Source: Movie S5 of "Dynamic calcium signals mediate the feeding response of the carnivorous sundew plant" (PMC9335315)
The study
Sundew leaves carry hairs called tentacles on the upper surface, each a stalk with a glandular tip (the head) that secretes sticky mucilage. The authors made transgenic plants expressing a calcium sensor and imaged leaves given live flies, touch or chemicals.

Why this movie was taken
Prey gives both mechanical and chemical stimuli, so this tests a mechanical one alone. Individual tentacles are bent with a glass probe; the related figure panel puts the touch at 00:00, but it is unsure whether the movie clock uses the same zero. The plant expresses GCaMP3 (brighter when cytoplasmic calcium rises), imaged with a fluorescent dissecting microscope. Intensity is shown in blue to green; the colour scale is not explained. Single panel, 31 frames, clock in min:s from 00:00 to 00:30, about 1 s per frame. Scale bar 200 µm.

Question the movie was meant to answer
Does the GCaMP3 signal in tentacles change when they are bent, and if so where and when?

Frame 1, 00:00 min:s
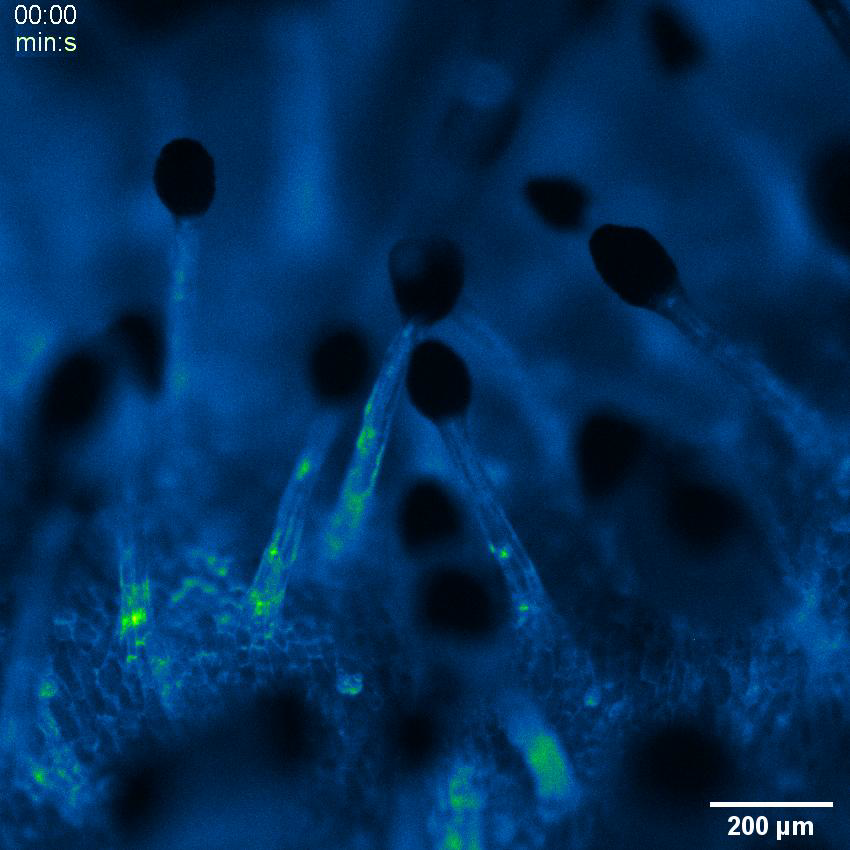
The leaf is probably near rest, with its tentacles extended above the lamina and no probe clearly in contact with them. Each tentacle is a multicellular stalk of long epidermal cells around a thin vascular core, topped by a gland that secretes mucilage. In earlier electrical work on sundews, deflecting the head produced a receptor potential and then action potentials running down the stalk, with bending near the base following. Calcium entry into the cytoplasm is a likely partner of those signals, and this experiment asks whether mechanical bending alone, without prey chemistry, raises it, and where.

GCaMP3 is dim along most stalks and outlines the lamina's epidermal cells, as expected where a large vacuole presses the cytoplasm into a thin layer. Several stalks already carry brighter patches, mostly in their lower parts, including the central tentacle. These could be elevated calcium, perhaps left from handling, but thicker cytoplasm or uneven sensor expression would look the same in one frame. The heads are almost black, probably because gland pigment absorbs the light or because they express little sensor, so their darkness cannot be read as low calcium. Any response will have to be judged in the stalks and lamina, against this uneven baseline.

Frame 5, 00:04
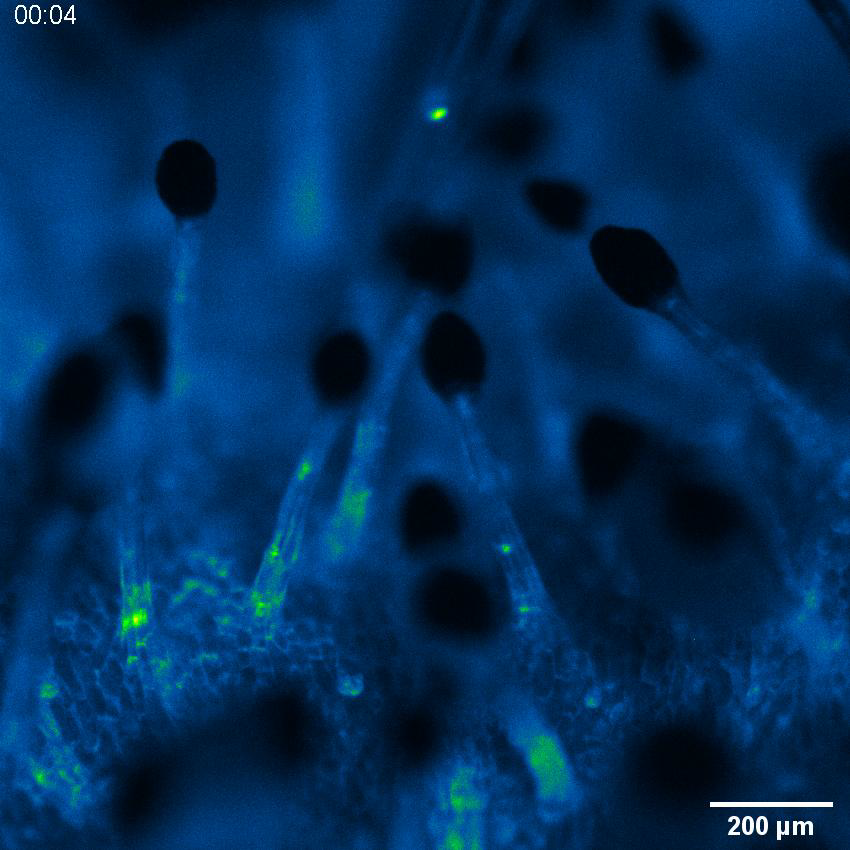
The probe now deflects the central tentacle. Between 00:01 and 00:02 its head is pushed aside and its stalk begins to bow; by 00:03 the head sits roughly 60 µm from where it started. The right neighbour's head is displaced about as far, and a second head that lay behind the central one comes into view under the probe. Three tentacles are therefore probably being bent, directly or through shared mucilage, while the lamina shifts by only about 2 µm. Movement this abrupt, timed to contact, is passive bending rather than the plant's own response.

A clear calcium response has not yet appeared. At 00:03 and 00:04 the right neighbour's neck, just below its gland, carries a slightly brighter patch, and the central neck brightens briefly at 00:03. These could be early calcium, but tilt and refocusing could produce the same change. The central stalk's older patches fade as it leaves focus, so this is not evidence of falling calcium. Undisturbed tentacles and lamina keep their baseline pattern, with no sign of spread.

The intense spot travels with the probe, so it is not GCaMP3. Its blurred disc at 00:00 shows that the probe was already hovering nearby.

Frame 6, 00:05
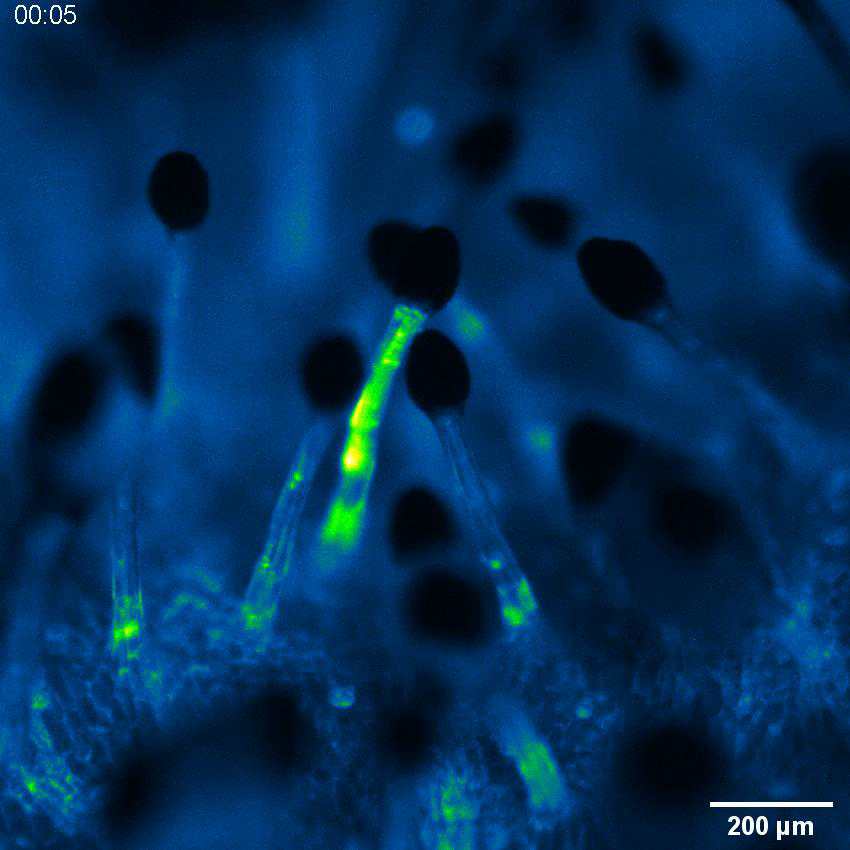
The bent central tentacle now shows a strong rise in GCaMP3 signal, so cytoplasmic calcium has probably climbed along its stalk. Within one frame, 2 to 4 s after bending began, it lights up from the neck below the gland to the lower stalk, brightest mid-stalk. The stalk has also sharpened, but refocusing alone should not make the formerly dim upper stalk this bright. The leaf shifts by about 20 to 30 µm in the same frame as the probe blurs and probably lifts away, yet distant tentacles carried along with it stay near baseline. Release may contribute, but being moved with the leaf seems not to be enough.

In Cape sundew, transcripts for homologues of a stretch-activated channel lie in the gland's outer secretory cells (PMC7963481), and action potentials start just below the head and run to the stalk base (PMC10181276). A similar signal could admit calcium along this stalk, but one frame per second cannot show where the rise began.

The other displaced tentacles respond in this frame too. The right neighbour's base brightens clearly in a few cells while its upper stalk stays dim, and the blurred stalk behind, probably that of the overlapping head, gains two faint patches.

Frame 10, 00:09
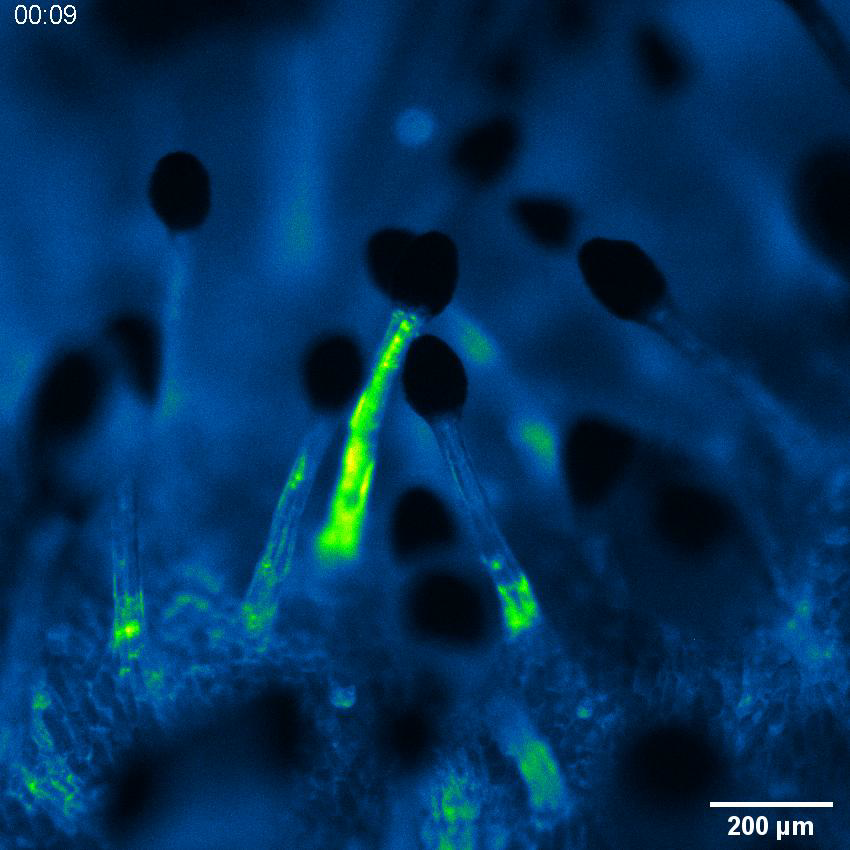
The bent tentacle keeps its calcium high while its lower stalk catches up with the mid-stalk. From 00:05 to 00:07 the brightest mid-stalk patch weakens as GCaMP3 signal fills the dim gap below it, and the lower stalk keeps brightening to 00:09. Just below the gland the signal peaks at about 00:07, then weakens and narrows, as if some outer cells were recovering. GCaMP3 releases calcium within about a second or less, so the persistence probably reflects continuing calcium entry or slow removal. The lag could be a signal travelling down the stalk, as in this study's prey movie, or cells responding at different speeds.

The right neighbour's base brightens to a peak at about 00:08, outlining its cells while the stalk above stays dim. Because this tentacle was deflected about as far as the central one, its own bending explains this as readily as a signal through the leaf. The two patches in the stalk behind also grow, and a small patch high on the left neighbour's stalk brightens slightly. More distant tentacles and the lamina remain near baseline, so the response is still local.

The bent tentacle's head creeps about 10 µm back toward its starting place, slowing as it goes, which looks like elastic recoil rather than active bending.

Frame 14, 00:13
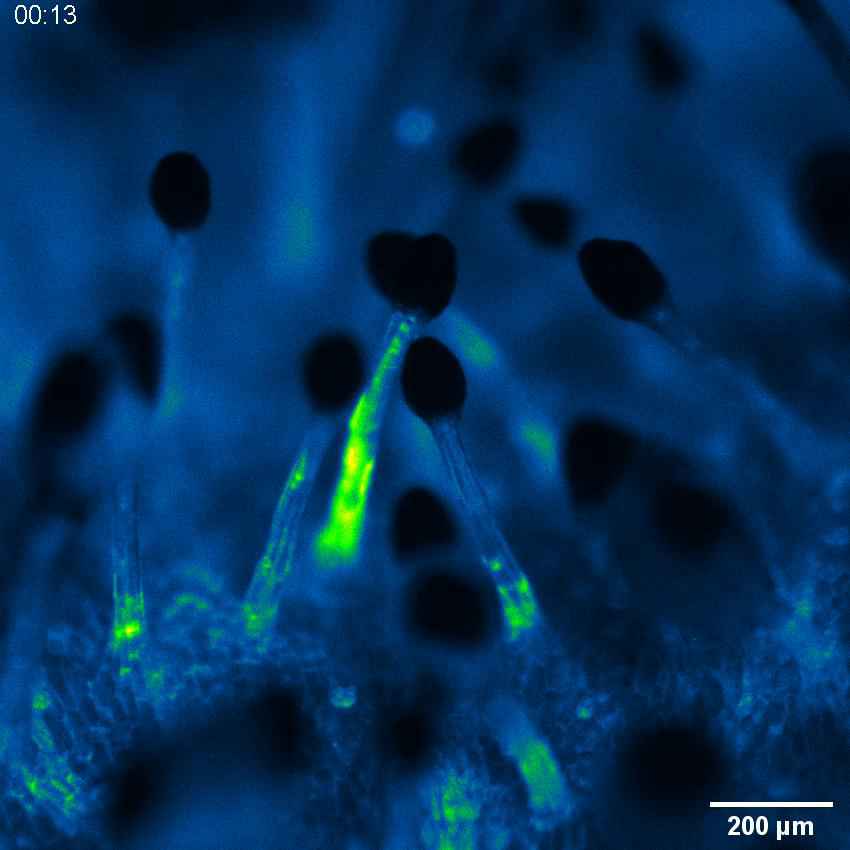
The bent tentacle is now recovering from the top down: calcium falls in the upper stalk while staying high from mid-stalk to the lower stalk. Below the gland, the GCaMP3 signal thins each second to a beaded strand, leaving dim stalk beside it. This supports the earlier hint that some cells there clear calcium sooner than others. The strand may be one cell file or the core, which this view cannot separate. Bleaching or focus drift is unlikely, because undisturbed tentacles keep their baseline.

Lower cells may have responded later, have longer-lasting calcium entry, or remove calcium more slowly through pumps and vacuolar uptake. Sundew tentacles are known to curl near the base, so sustained calcium there could help trigger bending, but no clear active curling is visible yet.

The right neighbour's base has passed its peak and is fading, and the patches in the stalk behind weaken slightly. The response is therefore not spreading further.

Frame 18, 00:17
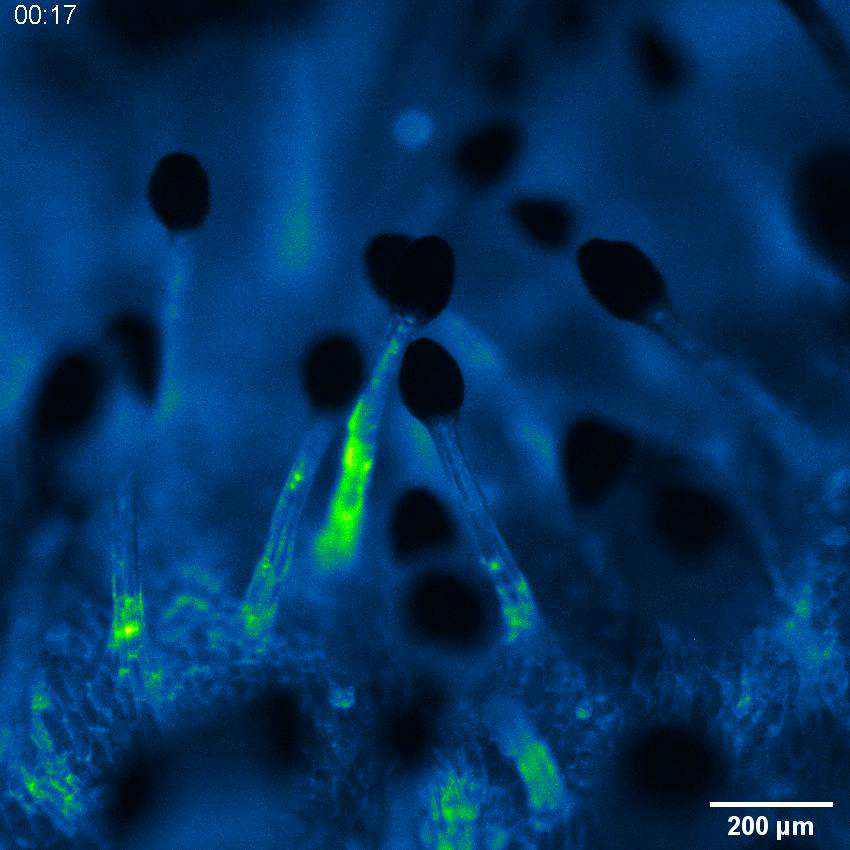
The bent tentacle is now recovering along its whole visible stalk, including the lower part that responded last. GCaMP3 signal there falls gradually from 00:13 to 00:17, while the strand below the gland breaks into faint beads. No second rise appears, so calcium removal now probably outpaces entry, with pumps and exchangers returning it to vacuole, ER and cell wall space. The mid-to-lower stalk still stands well above the upper stalk, and its dimming is patchy, suggesting that individual cells recover at different rates.

The two patches in the tentacle behind fade almost into background, and the right neighbour's base keeps dimming. Undisturbed stalks hold their bright baseline patches, which argues against bleaching. Both lesser responses are thus transient, and the event remains confined to tentacles at or beside the contact.

No clear active curling has followed. A single bend may be too weak a stimulus, or movement may come later than this calcium rise; these seconds cannot decide.

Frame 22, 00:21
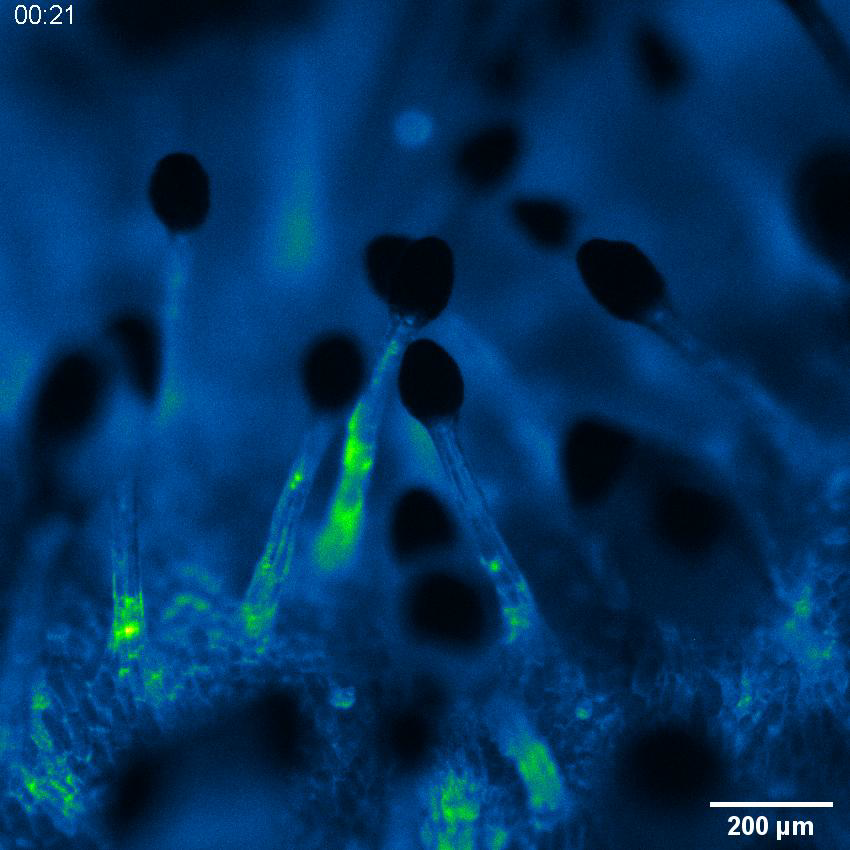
The bent tentacle continues to clear calcium slowly, and its cells are returning to rest at different rates. GCaMP3 signal weakens further from 00:17 to 00:21. A dimmer gap widens between a mid-stalk group of cells that stays bright and the lower stalk, which is now fading as a broad patch. Because this stalk carried bright lower patches before contact, part of what remains may be its own baseline rather than unfinished recovery. Below the gland only faint beads persist, with little further change.

The patches in the tentacle behind are now almost lost in background, and the right neighbour's base dims slightly more, while undisturbed stalks and lamina hold steady. The calcium rise therefore looks like a single local transient, quick to start and slow to end.

The tentacle still shows no active curling. In Cape sundew one touch usually sets off a train of action potentials, and bending needs several (PMC10181276), so a single push need not be below threshold. Movement can also start late or not at all: in two other sundews, touched marginal tentacles that bent did so after a median of 15 to 38 s, and many never moved (PMC9740574).

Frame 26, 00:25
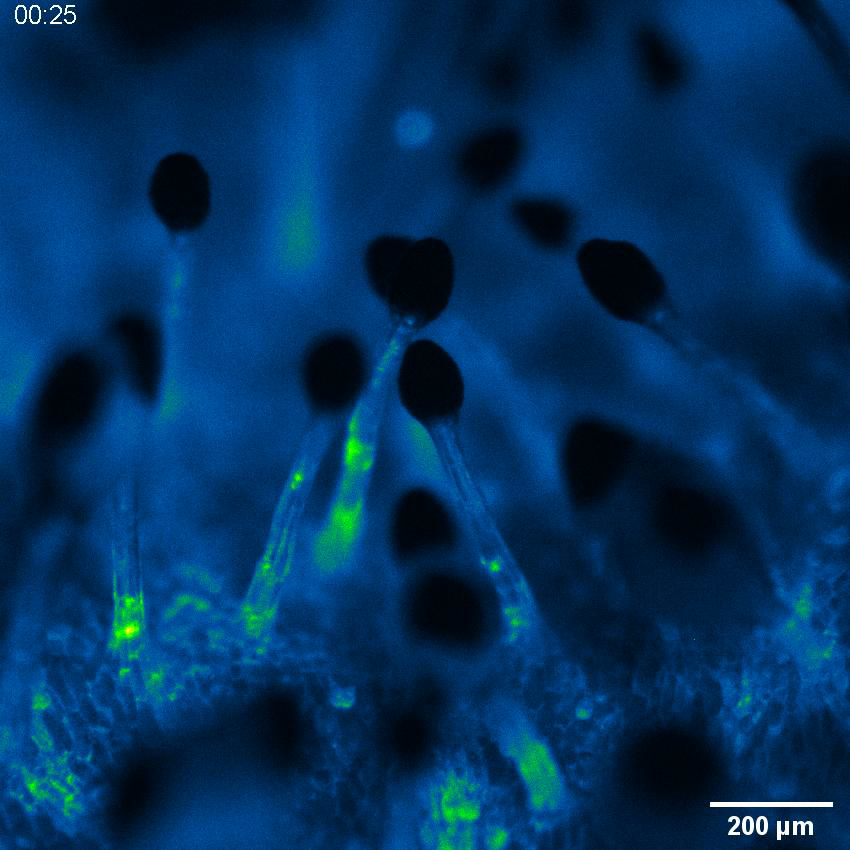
The bent tentacle is in the slow tail of its recovery, with calcium still draining from the stalk but little else changing. From 00:21 to 00:25 the mid-stalk GCaMP3 patch shrinks, mostly from its upper end, to a compact group of cells, and the lower stalk dims slightly. The last beads below the gland fade almost into the stalk.

A tail this gradual, after a rise within about one frame, probably reflects pumps and exchangers working against a shrinking calcium excess, perhaps with some residual entry. Compared with the sharp, unbent view at 00:00, the upper stalk and the gap are close to their starting brightness, while the mid-stalk group and lower stalk remain about 30% brighter on the display scale. These could be slow cells, but the stalk now lies at a different tilt, and undisturbed tissue has itself brightened by roughly 5 to 20%, so the excess is not all calcium still to be cleared.

The right neighbour's base changes little, and no second calcium rise appears. The bent tentacle's head creeps only a micrometre or two further toward its starting place, so there is still no active curling.

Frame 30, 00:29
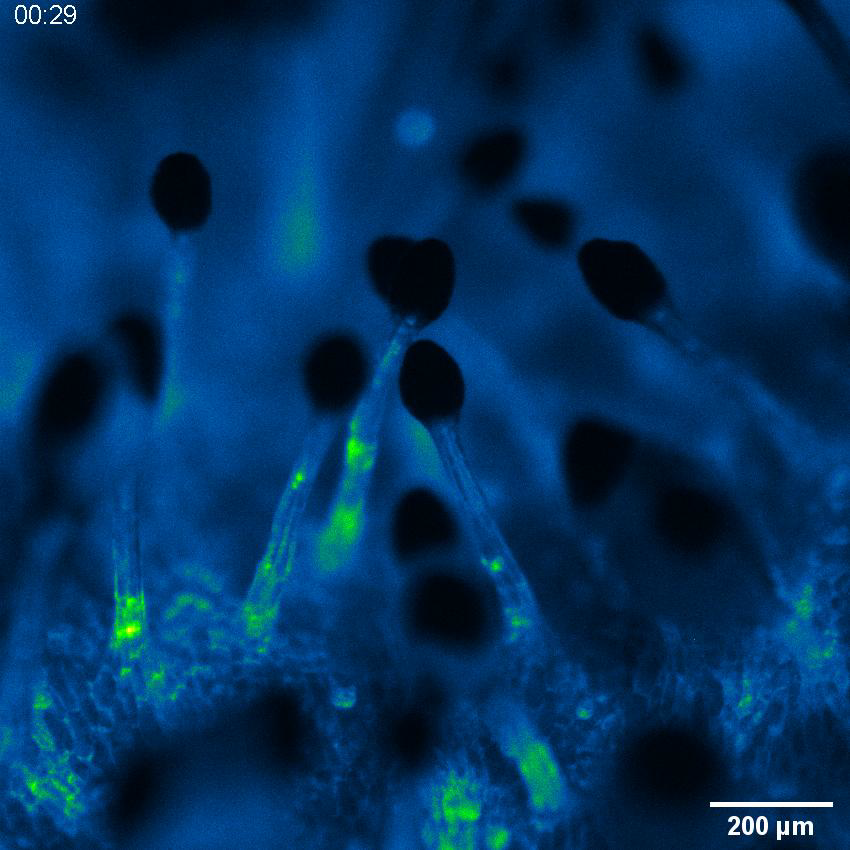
The bent tentacle is close to a steady state, with only a little more calcium leaving its cytoplasm. From 00:25 to 00:29 the GCaMP3 signal in the mid-stalk group and lower stalk dims slightly, and the link between them thins, while the stalk below the gland hardly changes. The slowing fits removal that weakens as calcium nears rest, although part of what remains may be this stalk's own baseline, since the same region held brighter cells before contact.

Neighbouring tentacles and lamina are steady, and the bent head has moved only a micrometre or two relative to them, so no curling or second calcium rise has appeared.

Over the movie, then, bending without prey was followed by a rise in the touched stalk within about 4 s, a later peak lower down, and recovery over more than 20 s. The weaker responses at the right neighbour's base and in the stalk behind do not establish signalling between tentacles, because the right neighbour was deflected as far as the central one and the other was probably pushed too.

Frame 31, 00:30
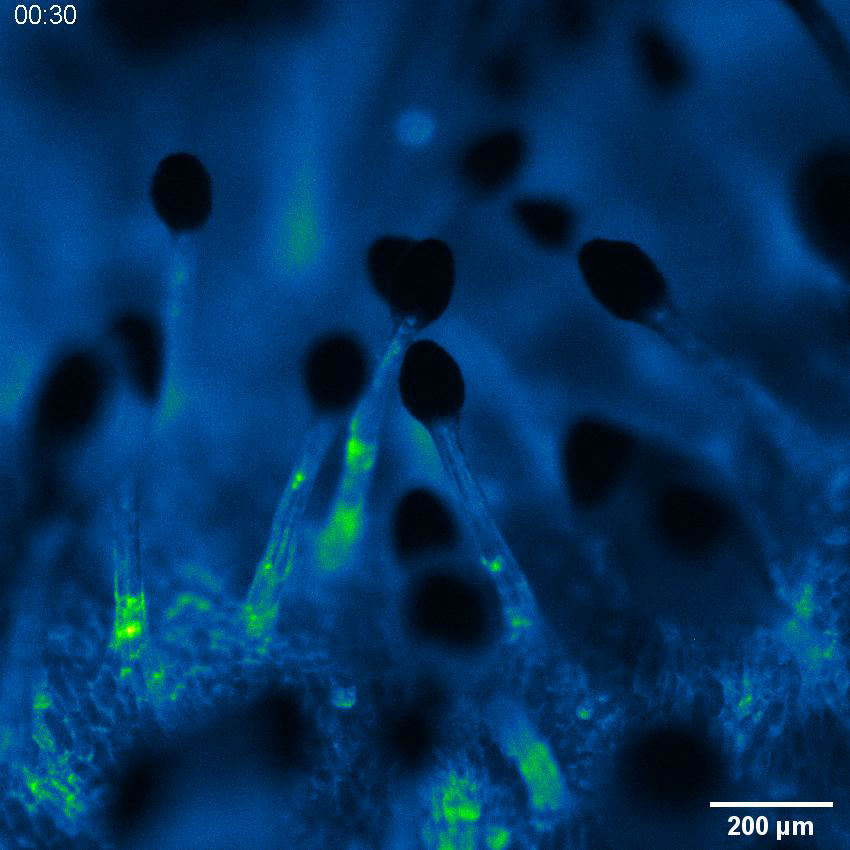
The leaf did not visibly change in this last second. The bent tentacle's mid-stalk group and lower stalk keep the GCaMP3 signal they had at 00:29, and its head stays in place. The right neighbour's base and the lamina cells around it are also steady, so no delayed calcium rise has reached the leaf surface in view.

Calcium entry and removal in the stalk are therefore probably near balance, although one second is too short to detect a slow remaining decline. The movie ends without showing whether the last bright cells are still recovering or were bright at rest. It also ends without active curling, so this calcium transient was not followed by visible movement within about 30 s. That leaves open whether a single bend is below the threshold for movement or the movement simply comes later.

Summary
Sundew tentacles sense deflection and convert it into electrical signals that, in earlier work, run down the stalk and precede bending. Here the stalk also raises its cytoplasmic calcium. At 00:00 GCaMP3 is uneven, with bright lower patches in several stalks. The probe bends the central tentacle between 00:01 and 00:02 and displaces the right neighbour about as far, roughly 60 µm by 00:03. At 00:05 the central stalk is bright from neck to lower part, probably through mechanosensitive channels and further calcium entry. The neck peaks at about 00:07 and the lower stalk at about 00:10 to 00:11. Calcium then falls first near the neck and later below, and changes little by 00:29 to 00:30. The last bright cells lie roughly where patches existed before contact but remain somewhat brighter than then. The right neighbour's base peaks at about 00:08 and loses most of its rise by the end. A stalk behind shows a weaker transient. The bent tentacle's head creeps back roughly 15 to 20 µm toward its starting place, slowing as it goes, which looks like recoil; no active curling is visible by 00:30.

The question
Yes: GCaMP3 rises in the bent tentacle's stalk 2 to 4 s after bending begins. Frames 00:00 and 00:05 show the rise; 00:09, 00:17, 00:25 and 00:30 show the later response lower down and the recovery. The movie answers clearly whether the stalk responds, but only partly where and when. Dark heads hide any gland response, motion and blur obscure 00:02 to 00:04, and one frame per second cannot locate the origin. Spread is also unsettled, because the right neighbour was bent too and the stalk behind probably was. The leaf shifts by 20 to 30 µm between 00:04 and 00:05, but distant tentacles that moved with it did not light up, which serves as a partial control. This is one touch on one leaf, without a no-contact control.

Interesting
1. The strong rise appears in the frame where the leaf shifts and the probe seems to lift away. Release, rather than bending, could be the trigger, or the delay could be channel and signal build-up. Confidence is low, because the stalk was out of focus just beforehand. Test: hold the bend for varied times and image faster.

2. Calcium recovers from the neck downward. Longer elevation low in the stalk could prime the region where tentacles curl. The lack of curling is not surprising, since in two other sundews many touched tentacles never bent and the median delay was 15 to 38 s (PMC9740574). Confidence is moderate for the pattern, low for its role. Test: use a ratiometric sensor, record for minutes, and count bends needed for curling while blocking calcium entry.

3. The right neighbour responds mainly at its base although its head was pushed, whereas the central stalk responds along its length. In Cape sundew, action potentials travel to the tentacle base but not into the trap tissue (PMC10181276), yet in this study's prey movies calcium spreads into the lamina. A small patch on the left neighbour's stalk, displaced by only about 5 µm, also rises and falls slightly. These could be local strain, weak spread or focus change. Blurred patches that brighten late, beside the right neighbour's stalk and in a distant stalk, resemble a slow brightening of undisturbed tissue and need no response. Confidence is moderate for the right base, low for the left patch. Test: deflect an isolated tentacle with focal stacks and longer recording.

